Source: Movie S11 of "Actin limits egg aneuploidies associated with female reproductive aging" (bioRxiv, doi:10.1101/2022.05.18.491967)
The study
The authors work with mouse eggs arrested in metaphase II. They manipulate F-actin, microtubules and the cohesin subunit Rec8, which helps hold sister chromatids together, and follow what the chromatids do.

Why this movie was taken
It is the F-actin-stabilised condition of an experiment in which Rec8 is fully degraded; a DMSO-treated egg is the control, filmed separately. The egg is from a young mouse and expresses TRIM21. It was treated with a high concentration of SiR-Actin (10 µM), a fluorescent jasplakinolide derivative that both stabilises and labels F-actin, then injected with concentrated Rec8 antibody so that Rec8 is destroyed (TRIM-Away). Magenta: chromosomes (H2B-mRFP). Grey: SiR-Actin. Single panel, live confocal imaging; stacks of about 40 µm in 1.5 µm sections were acquired, but whether the movie shows a projection is not stated. One frame every 5 min, clock printed from 0 to 180 min. Scale bar 10 µm.

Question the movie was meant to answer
How do the chromatids move and where are they positioned over three hours in an egg with Rec8 degraded and F-actin stabilised?

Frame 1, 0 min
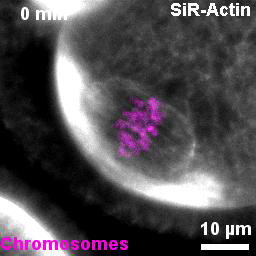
This is a mouse egg held in metaphase II, where the spindle normally lies beneath an actin-rich cortical cap while the egg awaits fertilisation. Centromeric cohesin containing Rec8 holds sister chromatids together against opposing microtubule pulls. At fertilisation separase cleaves it, and sisters part in anaphase II. Here TRIM21 and the Rec8 antibody remove that linkage without fertilisation. Earlier work found actin filaments within mammalian egg spindles, where they support kinetochore microtubule bundles. Stabilising F-actin therefore tests whether actin influences how far and how fast freed chromatids move.

The chromosomes still form a single group midway along the spindle region, as a loose, uneven plate roughly 13 µm long. The plate stands about perpendicular to the nearby cortex, so the unlabelled spindle probably lies parallel to it. SiR-Actin outlines the spindle region with a thin rim, which separates it from the cytoplasmic actin mesh, and faint signal lies inside. Cortical F-actin is thick along this side and densest on either flank of the plate, consistent with a cap that the drug may have exaggerated.

No separation into two polar sets is evident. The ragged plate could reflect early loss of cohesion, but individual sisters cannot be resolved, so this frame does not show whether Rec8 is already gone.

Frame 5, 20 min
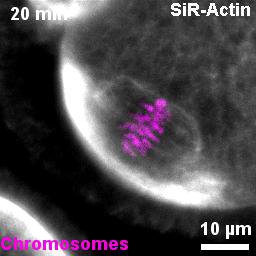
The chromatids draw into a tighter metaphase-like plate over the first 20 min, instead of starting to part: forces toward the two poles still appear balanced, and no anaphase-like separation has begun. The plate narrows along the spindle axis from about 8 to just over 7 µm while keeping its length of about 13 µm and its place midway along the spindle region. Its shift of about 1.4 µm is shared by the spindle rim and the cortex, so it is mostly movement of the egg rather than chromosome transport.

Within the plate, the chromosomes become more clearly drawn out into short rods along the probable spindle axis. Kinetochore microtubules pulling in opposite directions could align and gather them this way, although a slight roll of the spindle could also make the plate look thinner. Sister linkage could still be resisting that pull, or Rec8 could be falling without chromatids having yet moved apart; individual sisters remain unresolved.

F-actin still rims the spindle region and thickens the cortex on both flanks. A small SiR-Actin focus sharpens from about 10 min near one end of the spindle, probably close to a pole, although a focal shift could also reveal it.

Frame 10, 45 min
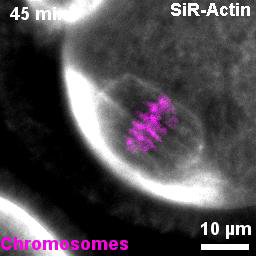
The spindle is still holding its chromosomes in a metaphase-like balance at 45 min, while F-actin near one end of it reorganises. The SiR-Actin focus described earlier persists, and from about 35 to 40 min a straight strand about 7 µm long becomes clear, running from it toward the middle of the plate. It probably reflects bundling or new polymerisation of filaments along spindle microtubules, since jasplakinolide derivatives promote both. It could instead be the spindle's cortical border coming into focus, as the region on its cortical side is brighter.

The chromosomes keep a plate of about 13 µm, moving mainly with the egg and spindle. At the end away from the cortex, faint chromatin now lies slightly apart on the side opposite the strand. This could be one chromatid loosening from the plate, but a displacement this small does not establish sister separation. Either enough cohesion remains, or freed chromatids are being restrained; without the DMSO control these cannot be distinguished.

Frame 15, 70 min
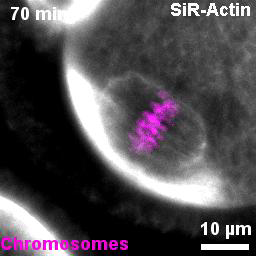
The spindle still keeps its chromosomes in one equatorial plate at 70 min, and the plate has tightened further, narrowing along the spindle axis from about 7 to 6 µm since 45 min while staying about 13 µm long. There is no net poleward movement and no anaphase-like split; its ragged edges show rods still aligned with the probable spindle axis. Any freed sisters have therefore not travelled far. Persisting linkage, balanced pulling or restraint by stabilised actin could each explain this.

The faint chromatin that lay apart at 45 min is no longer separate: the plate's inner end now fills that region, while dimmer chromatin extends beyond it along the plate. This weakens the idea of a chromatid leaving for a pole, and suggests local shuffling or slight rolling of the spindle.

The SiR-Actin strand fades from about 60 min, although the rim around the spindle persists. Because the drug opposes filament disassembly, the strand was more likely part of the spindle's border passing through focus than a newly built bundle, though remodelling remains possible. Over the same interval the weaker stretch of cap opposite the chromosomes fills in to nearly match its flanks, through added F-actin or accumulating label.

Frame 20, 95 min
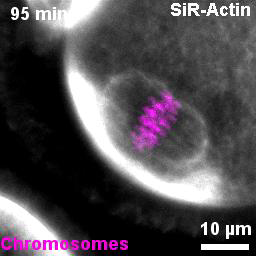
The spindle continues to hold its chromosomes at the equator at 95 min, with no chromatid seen travelling toward either end. The plate remains about 13 µm long, and chromosome-free spindle still lies on both sides of it. The dim chromatin beyond the plate's inner end becomes continuous with the plate by about 75-80 min, which fits local shuffling or rolling rather than escape.

By 90-95 min, the rods look somewhat more like two uneven rows, with small dark gaps between them, especially toward the inner end. Sisters drawn slightly apart under tension, or freed but not yet transported, could look this way. So could overlapping chromosomes, and the plate's width varies by only about 0.5 µm, so this is only a hint of sister separation.

F-actin still encloses the spindle region, and the rim at the spindle end that lay against the cap now stands out as a separate border, with a darker gap opening between them. The spindle end may be easing away from the thick flank of the cap, or coming into better focus. The two ends of the rim stay about 24 µm apart, so the spindle is not collapsing. This actin enclosure is compatible with stabilised actin restraining chromatids, but incomplete Rec8 loss would also leave the plate intact.

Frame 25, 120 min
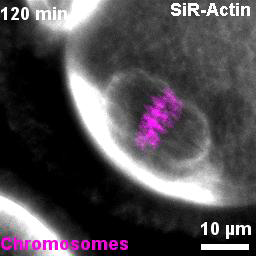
The spindle still holds its chromosomes in a compact equatorial plate at two hours, so whatever keeps the chromatids from moving apart has not given way. The plate remains about 13 µm long and has not widened along the spindle axis. Its small shift is shared by the spindle rim and cortex, so it is mostly egg movement.

The hint of two rows at 95 min has not developed: several central rods now look continuous across the plate, which favours overlap or slight turning over progressive sister separation. The plate's cortical end looks like one rounded mass from about 105 to 115 min, then two-lobed at 120 min, a change too brief to call a split.

The F-actin rim and thick cap persist, and faint SiR-Actin streaks lie along the spindle axis between plate and rim. In other mouse eggs, Trim-Away of tagged Rec8 released up to four single chromatids within 1.5 hours (PMC12618256). Proteasomal depletion is gradual, but at two hours delayed Rec8 loss becomes a less likely explanation. Stabilised spindle actin is probably restraining the chromatids, but that needs comparison with the control.

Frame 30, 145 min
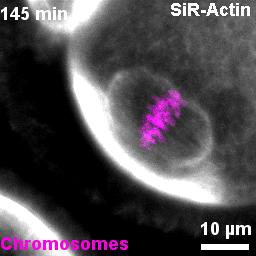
The spindle still holds its chromosomes at the equator at 145 min, with no poleward movement of chromatids and no sign of anaphase-like elongation. The plate stays about 13 µm long, and the F-actin rim, a proxy for the unlabelled spindle's outline, keeps its long, rounded shape, about 24 µm from end to end. That makes spindle collapse an unlikely reason for the chromatids staying put.

The two lobes at the plate's cortical end merge by about 130 min and the end then tapers, so they were not separating sisters; local shuffling or slight rolling explains this better.

Fine SiR-Actin streaks lie between plate and rim on both sides of the plate at about 130 min, and remain visible at 145 min in the half of the spindle farther from the cap-side end seen earlier. Their alignment with the spindle axis fits actin filaments running beside microtubules, and their persistence in one half argues against a passing flicker. Such filaments could resist chromatid movement by stiffening or crosslinking kinetochore fibres, but this movie shows only their coexistence with an intact plate.

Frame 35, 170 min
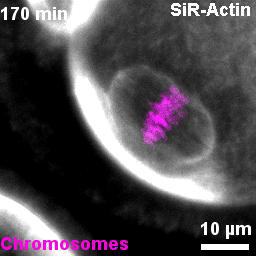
The spindle still keeps its chromosomes together at the equator at 170 min, so nearly three hours have passed without an anaphase-like split or a chromatid travelling to a pole. The plate is about 12.5-13 µm long, and its shift of under 1 µm is shared by the F-actin rim, so it is mostly movement of the whole spindle or egg.

The middle and inner half of the plate look slightly broader and more diffuse at 170 min, with dim chromatin along one side. Freed sisters edging apart could do this, but so could chromosomes tilting or lying at another depth. The broadening is only about half a micrometre, no more than the plate has varied before, and it stays joined to the plate, so it is not evidence of separation.

SiR-Actin streaks persist between plate and rim, becoming somewhat clearer from about 155 min, and the rim and cap persist too. The stabilised actin thus remains aligned with the spindle while the plate holds, which fits sustained restraint of chromatids, although residual cohesion would also hold them here.

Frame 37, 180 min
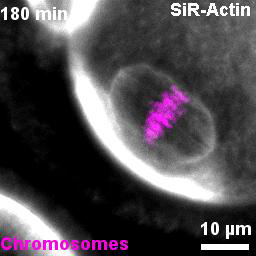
The spindle ends the three hours still holding its chromosomes in one equatorial plate about 12.5 µm long, with chromosome-free spindle on both sides. The slight broadening seen at 170 min continues at 175 min, to about 6.2 µm along the spindle axis, and has tightened to about 5.7 µm by 180 min, while the cortical end tapers. That reversal favours tilting or a change in depth over sisters progressively separating.

Because this egg is still arrested, with no sign of anaphase, freed sisters need not leave as two tidy sets. They could instead be pulled apart unevenly and scatter along the spindle. Neither outcome appears here, though shuffling of a micrometre or so within the plate would be hard to detect.

F-actin still rims the spindle and thickens the cap. In the companion DMSO egg, also with Rec8 fully degraded, chromatids do scatter within the same three hours. Stabilised spindle actin is therefore probably restraining the chromatids here, perhaps by stiffening or crosslinking kinetochore fibres, although this movie does not show Rec8 loss directly.

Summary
The metaphase II spindle balances opposing kinetochore-microtubule pulls, which Rec8 normally resists by linking sister chromatids. The study reports Rec8 fully degraded here, leaving chromatids free to respond to those pulls while SiR-Actin stabilises F-actin around and within the spindle.

The chromatids start as a loose, gappy equatorial plate about 13 µm long and 8 µm wide along the spindle axis (0 min). The plate narrows to about 7 µm by 25-45 min and 6-6.5 µm by 65-75 min, with rods drawn out along the probable spindle axis. A faint chromatin mass beside it at 45 min and a hint of two rows at 95 min do not develop into separation. The plate is still equatorial, about 12.5 µm long and just under 6 µm wide, at 180 min.

F-actin persists as a spindle rim, fine streaks along the spindle axis and a thick cortical cap. The rim's ends stay about 24 µm apart from 60 to 180 min, so the spindle does not collapse. Most of the plate's displacement is shared with the egg. Stabilised actin probably restrains the freed chromatids, perhaps by stiffening or crosslinking kinetochore fibres.

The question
The chromatids stay together at the spindle equator for three hours. None is seen reaching a pole or scattering along the spindle, and chromosome-free spindle remains on both sides of the plate throughout. Their visible movement is local shuffling, with a tightening of the plate that happens mostly in the first 70 min.

The companion DMSO egg, also with Rec8 fully degraded, behaves differently: chromatin protrudes from its plate by 20 min, clearly separate chromatids appear by 60 min, and they spread over roughly 25-34 µm from 75 min onward. One egg of each kind supports restraint by stabilised actin, but does not prove it. Sisters are unresolved here, so separations of about a micrometre could be missed, and neither movie shows Rec8. Equal Rec8 loss in both conditions would need to be measured.

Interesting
1. The plate narrows along the spindle axis, from roughly 8 to 6 µm, while the DMSO plate widens from about 6.6 to 11 µm by 45 min. Chromosome alignment may be improving despite Rec8 loss, or the spindle may be rolling. Confidence is high for the narrowing, low for its cause. Three-dimensional kinetochore tracking would separate these.

2. The plate's centre moves from about 12.4 to 14 µm from the outer cortex, yet its distance from the cap's inner face stays near 9 µm. The cap opposite the chromosomes may therefore be thickening by about 1.3 µm, not letting the spindle drift away. Brighter label could exaggerate this. Confidence is moderate. Labelled membrane and microtubules, with and without Arp2/3 inhibition, would test it.

3. The cap begins with two dense flanks and a weaker centre, which fills in to match them by about 60-80 min. From about 60 min the spindle rim also separates visibly from the cap at one end, so it appears more closed. F-actin may be redistributing under the drug, perhaps guided by the chromatin-derived Ran-GTP that forms the cap in metaphase II oocytes (PMC8448345), or label and focus may be changing. Confidence is moderate for the pattern, low for its cause, because the cap is saturated from about 80 min. Unsaturated imaging with another actin probe, a SiR-Actin dose series and Ran perturbation would test this.

